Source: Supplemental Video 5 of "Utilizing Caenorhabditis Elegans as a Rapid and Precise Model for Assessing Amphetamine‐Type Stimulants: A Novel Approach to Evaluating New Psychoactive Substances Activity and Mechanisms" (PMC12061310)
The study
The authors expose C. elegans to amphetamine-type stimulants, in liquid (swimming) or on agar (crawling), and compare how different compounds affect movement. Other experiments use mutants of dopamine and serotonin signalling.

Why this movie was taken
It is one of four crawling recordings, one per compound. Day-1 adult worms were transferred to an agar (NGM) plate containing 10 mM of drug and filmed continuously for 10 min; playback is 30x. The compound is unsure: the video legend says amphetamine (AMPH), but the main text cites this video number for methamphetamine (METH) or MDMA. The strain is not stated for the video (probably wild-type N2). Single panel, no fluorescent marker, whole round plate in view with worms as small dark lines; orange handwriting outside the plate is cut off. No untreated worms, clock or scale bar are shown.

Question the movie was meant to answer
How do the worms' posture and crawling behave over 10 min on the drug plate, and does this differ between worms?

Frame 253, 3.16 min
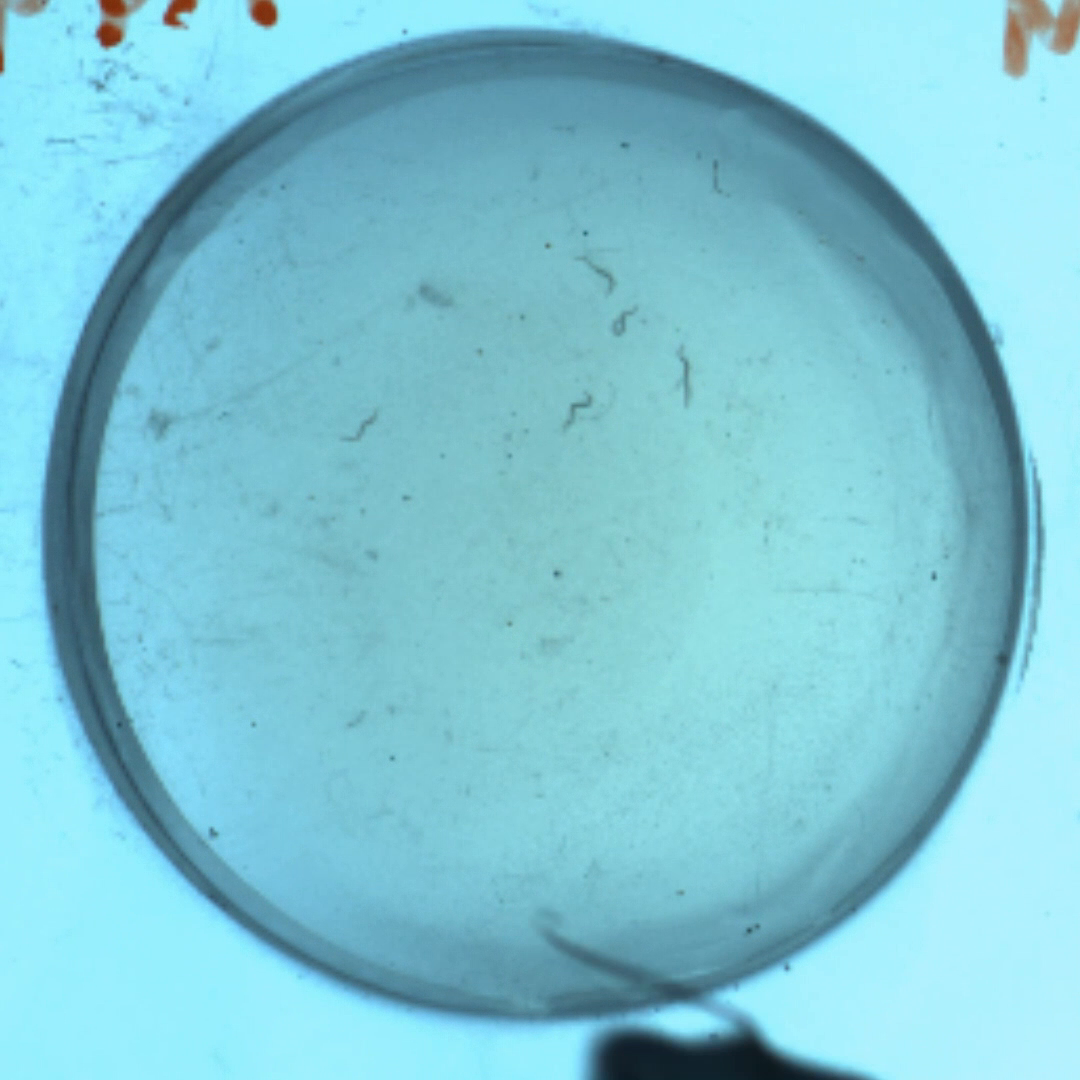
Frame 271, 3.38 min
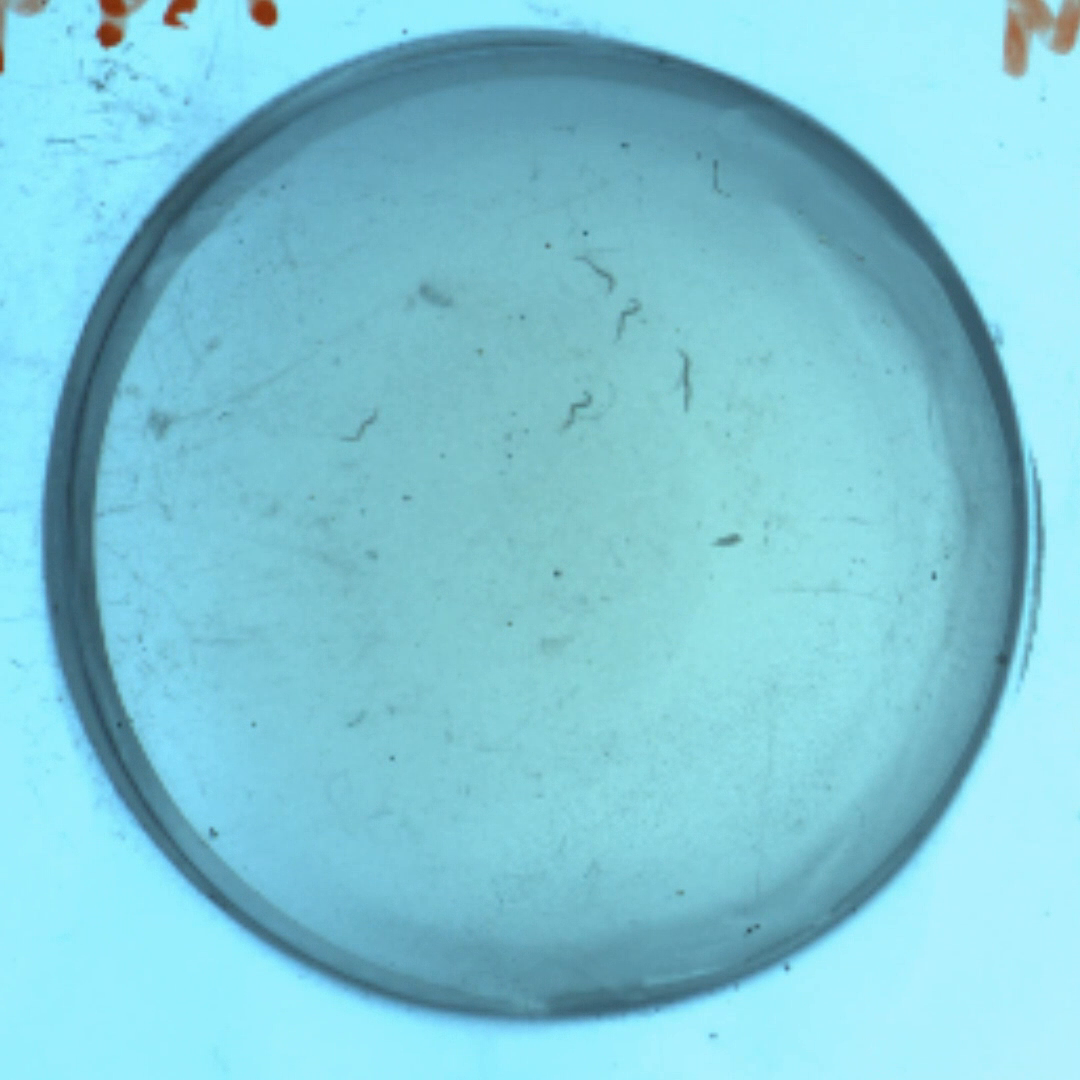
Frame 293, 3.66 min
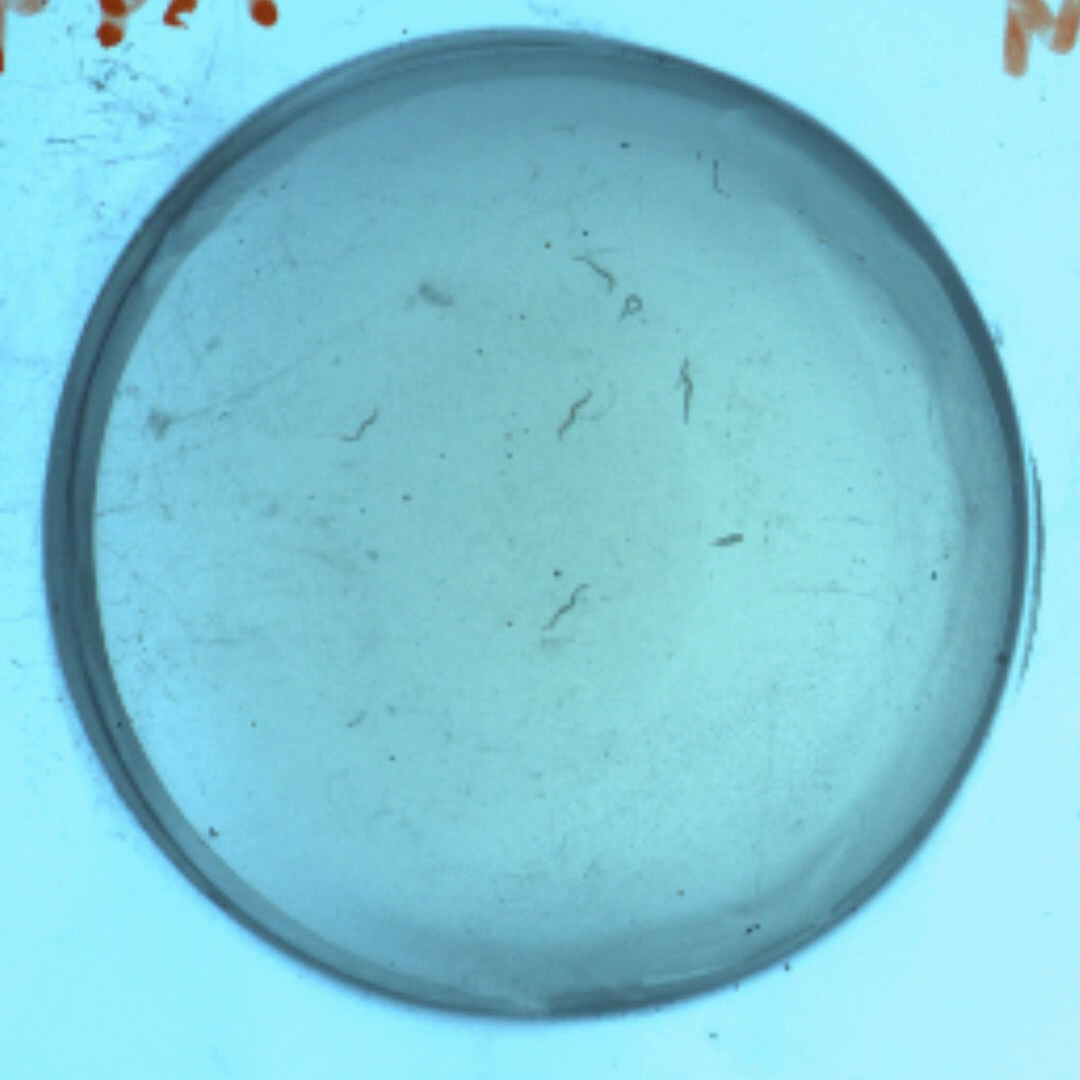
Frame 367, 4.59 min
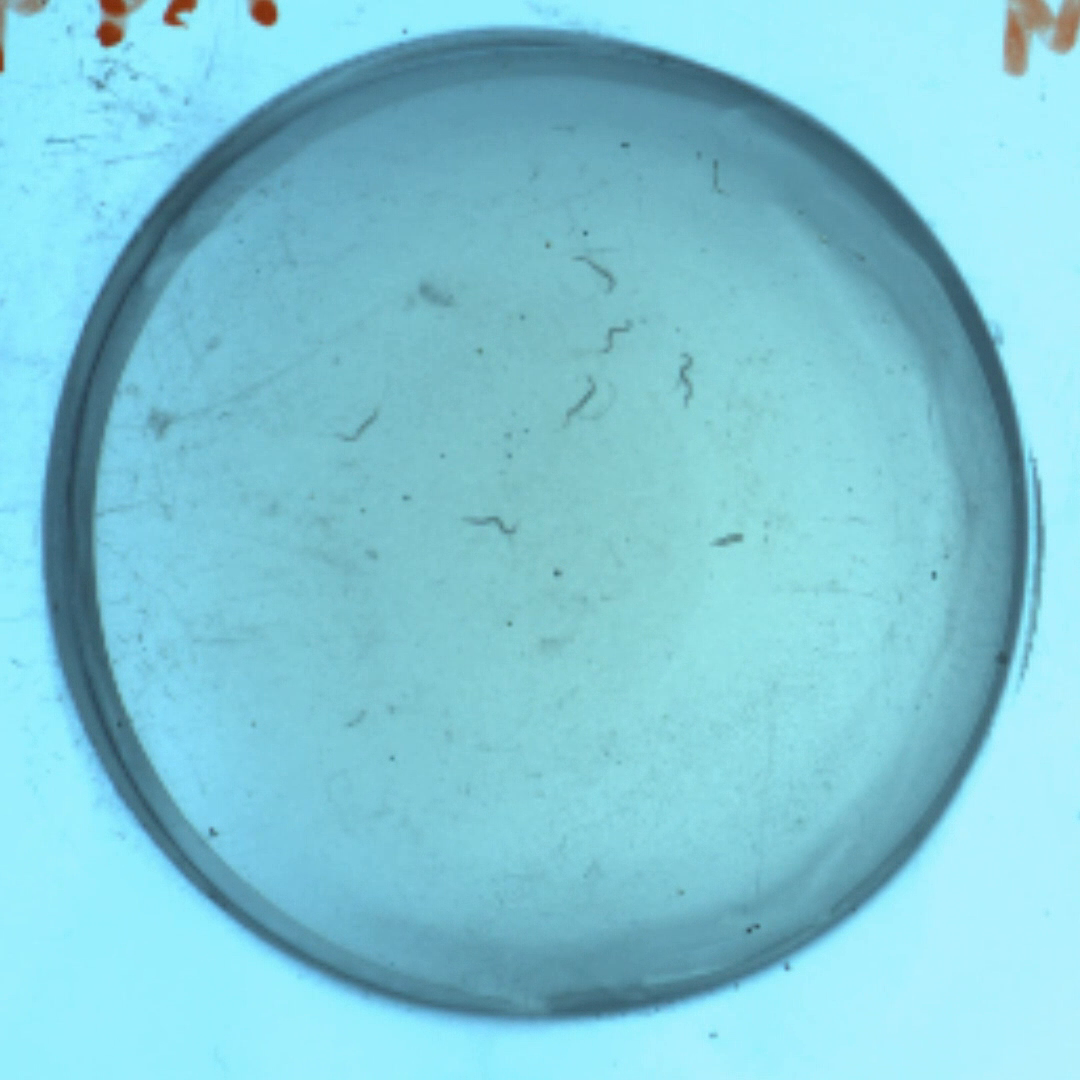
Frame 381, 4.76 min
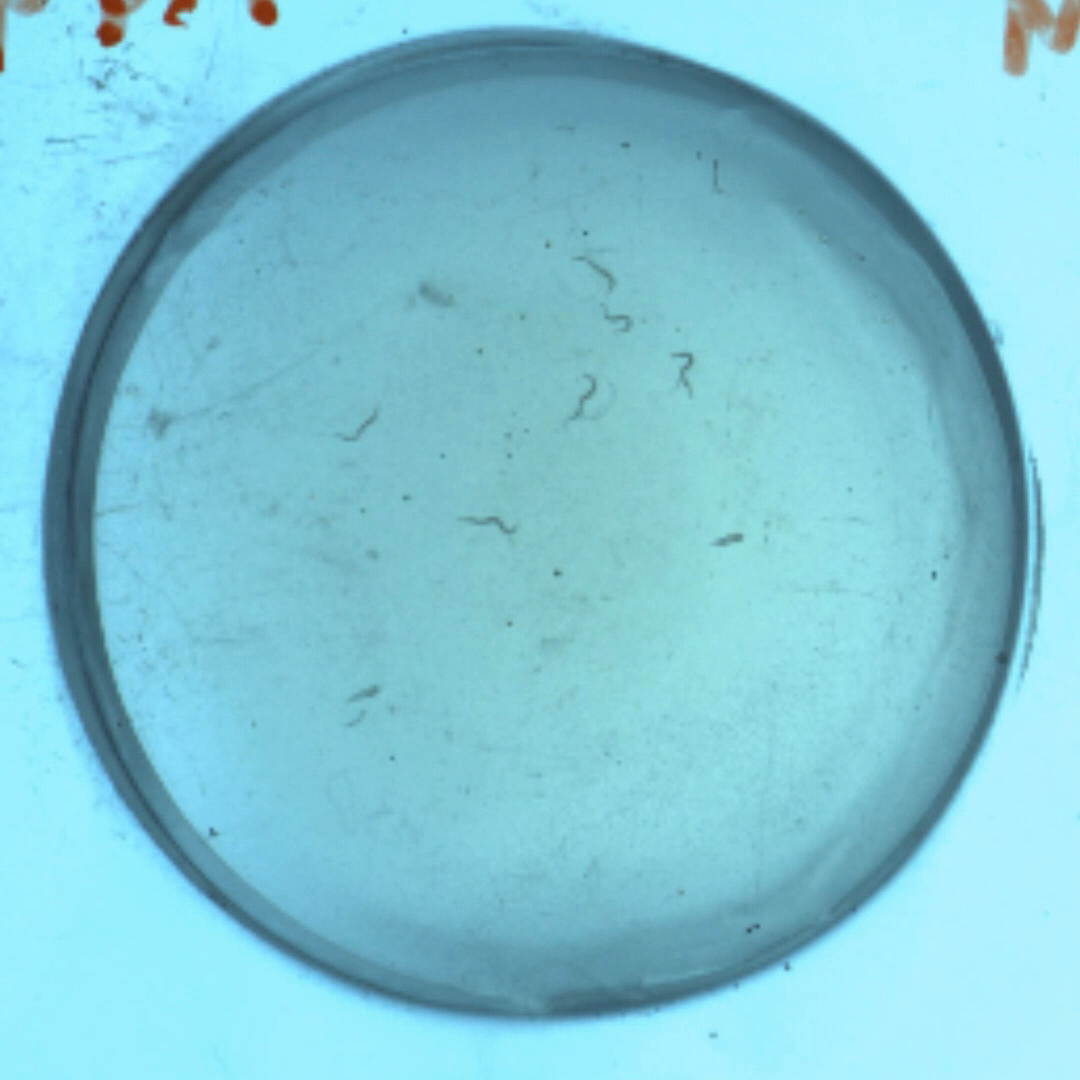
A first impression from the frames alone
Tight loops form at either end of the body and switch ends while the rest stays fairly straight. Seen: the compact-S worm loops one end, opens it, then loops the opposite end. The lower worm does the same between about 7.7 and 8.4 min, and the neighbour curls the end that then trails during its crawl. The behaviour therefore recurs in two or three animals. Established: LGC-55, an amphetamine-gated channel, acts in neck muscle and head motor neurons, and a turn normally begins at the head. Inference: looping at both ends argues against an explanation limited to the head or neck. It points to motor control along the whole cord, with local segments failing to pass their bend on.

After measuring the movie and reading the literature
Worm coils one end, not both
Worms on the drug plate do curl one end into a tight ring, but following three bodies frame by frame suggests that in each worm the same end curls every time, and that the ring only seems to change ends because the worm slides along or through its own coil.

The first reader saw tight loops form at one end of a crawling worm, open, and form at the other, and took this as evidence that bending fails along the whole nerve cord. A claim about ends needs each end followed through the coil, so I tracked the three named worms at every distinct frame, about 1.5 s apart. There is no untreated crawling movie, and head and tail cannot be told apart.

Loops are real in 3 of 3 worms. A change of anatomical end is supported in 0 of 3.

In the lower worm, one end passes 170 degrees of bend in 32 of 87 frames and the other in 1. Between its left hook and its lower-right ring the body slides along itself through a U-shape; tracks run forward and backward agree, although one of three forward alternatives, with a slightly worse fit, ends flipped. The neighbour coils one end, 38 of 40 frames against 0, and keeps it across the closed ring.

The compact-S worm is the hard case. A simple tracker showed a swap, but the loop changed handedness while shut, as it would if the worm slid through its ring. A tracker allowing sliding preferred this in both loops; limiting sliding fitted worse and missed the tips. The margin is 2-3%, and two of three backward alternatives for the first loop disagree, so I give 0.8. On synthetic worms the tracker kept the right end in 6 of 6; a synthetic true switch was not tried.

One worm in the METH-labelled movie S7 shows how stills mislead: its loop points in every direction, yet over 138 frames it is one end on a turning animal.

For these animals the better description is a one-ended, mostly one-sided coil (10 of 12 windows with constant side) with sliding. The whole-cord inference loses its support. Which end, which side and what cause are untested, and no receptor is tested by this movie.

The source reports a neck-locked posture and ventral-dorsal movement under METH and MDMA, and nothing found on coils or ends. Its only crawling plot, Figure S2, was readable as a legend only. Its video numbers conflict with its legends, so the compound is uncertain. The nearest opened paper tracks ventrally biased omega and delta coils and warns that coiled images are ambiguous. I score this as a reading artefact of sparse frames.

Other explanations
1. True looping of both ends from a failure to pass bends along the cord (first reader). For: loops at opposite image ends; first tracker swapped ends in the compact-S worm. Against: worse fit and missed tips when sliding is limited; other end passes 170 degrees in at most 1 frame in every block from frame 305 on. SHOWN: image positions. INFERRED: the rest. Likelihood 0.12, confined to the compact-S worm.
2. Whichever end leads coils. For: the body slides towards the loop before some loops, e.g. 0.5 body lengths before the lower worm's 667-687. Against: the other end leads too without looping past 170 degrees (1 of 87, 1 of 53). Likelihood 0.05.
3. Splice or swap between animals. Against: neighbours visible and separate in the frames used. Under 0.02.
4. On identity of the coiling end (compatible with the best explanation): it may be the tail. For: the neighbour crawls off with the other end leading, which fits a tail coil or a reversal. Darkness profiles do not decide. About 0.3.

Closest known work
Nearest: PMC5030097 (opened, passages). Same: coiled images are ambiguous and need sequence-based tracking; omega and delta turns are deep, ventrally biased coils. Differs: no drug, brief turns. Left as new: only the use of that caution on drugged worms, which is not a biological novelty.
PMC3614513 (opened, passages). Same: head touches and slides along the ventral side in an omega turn; exogenous tyramine immobilises. Differs: no amphetamine.
PMC6010301 (opened, passages). Same: lasting one-side bias (ventral circling). Differs: mutants, forward circling.
PMC12061310 (source, opened). Neck-locked, ventral-dorsal movement. The MDMA paper it cites (ref 23) was not opened. PMC4562599 (LGC-55): abstract only.

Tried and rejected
Checks: crops misplaced by the sheet title offset; not used. A check: timed out. A check: additive-overlap tracker shows a swap in the compact-S worm; superseded by the beam search for 213-311, and a check loop labels for that worm before frame 305 go with it. Head-tail by tip darkness indecisive. Lower worm 521-545 unreliable and not used. Neighbour backward free-arm tip after frame 617 left the crop. Figure S2 image could not be opened.

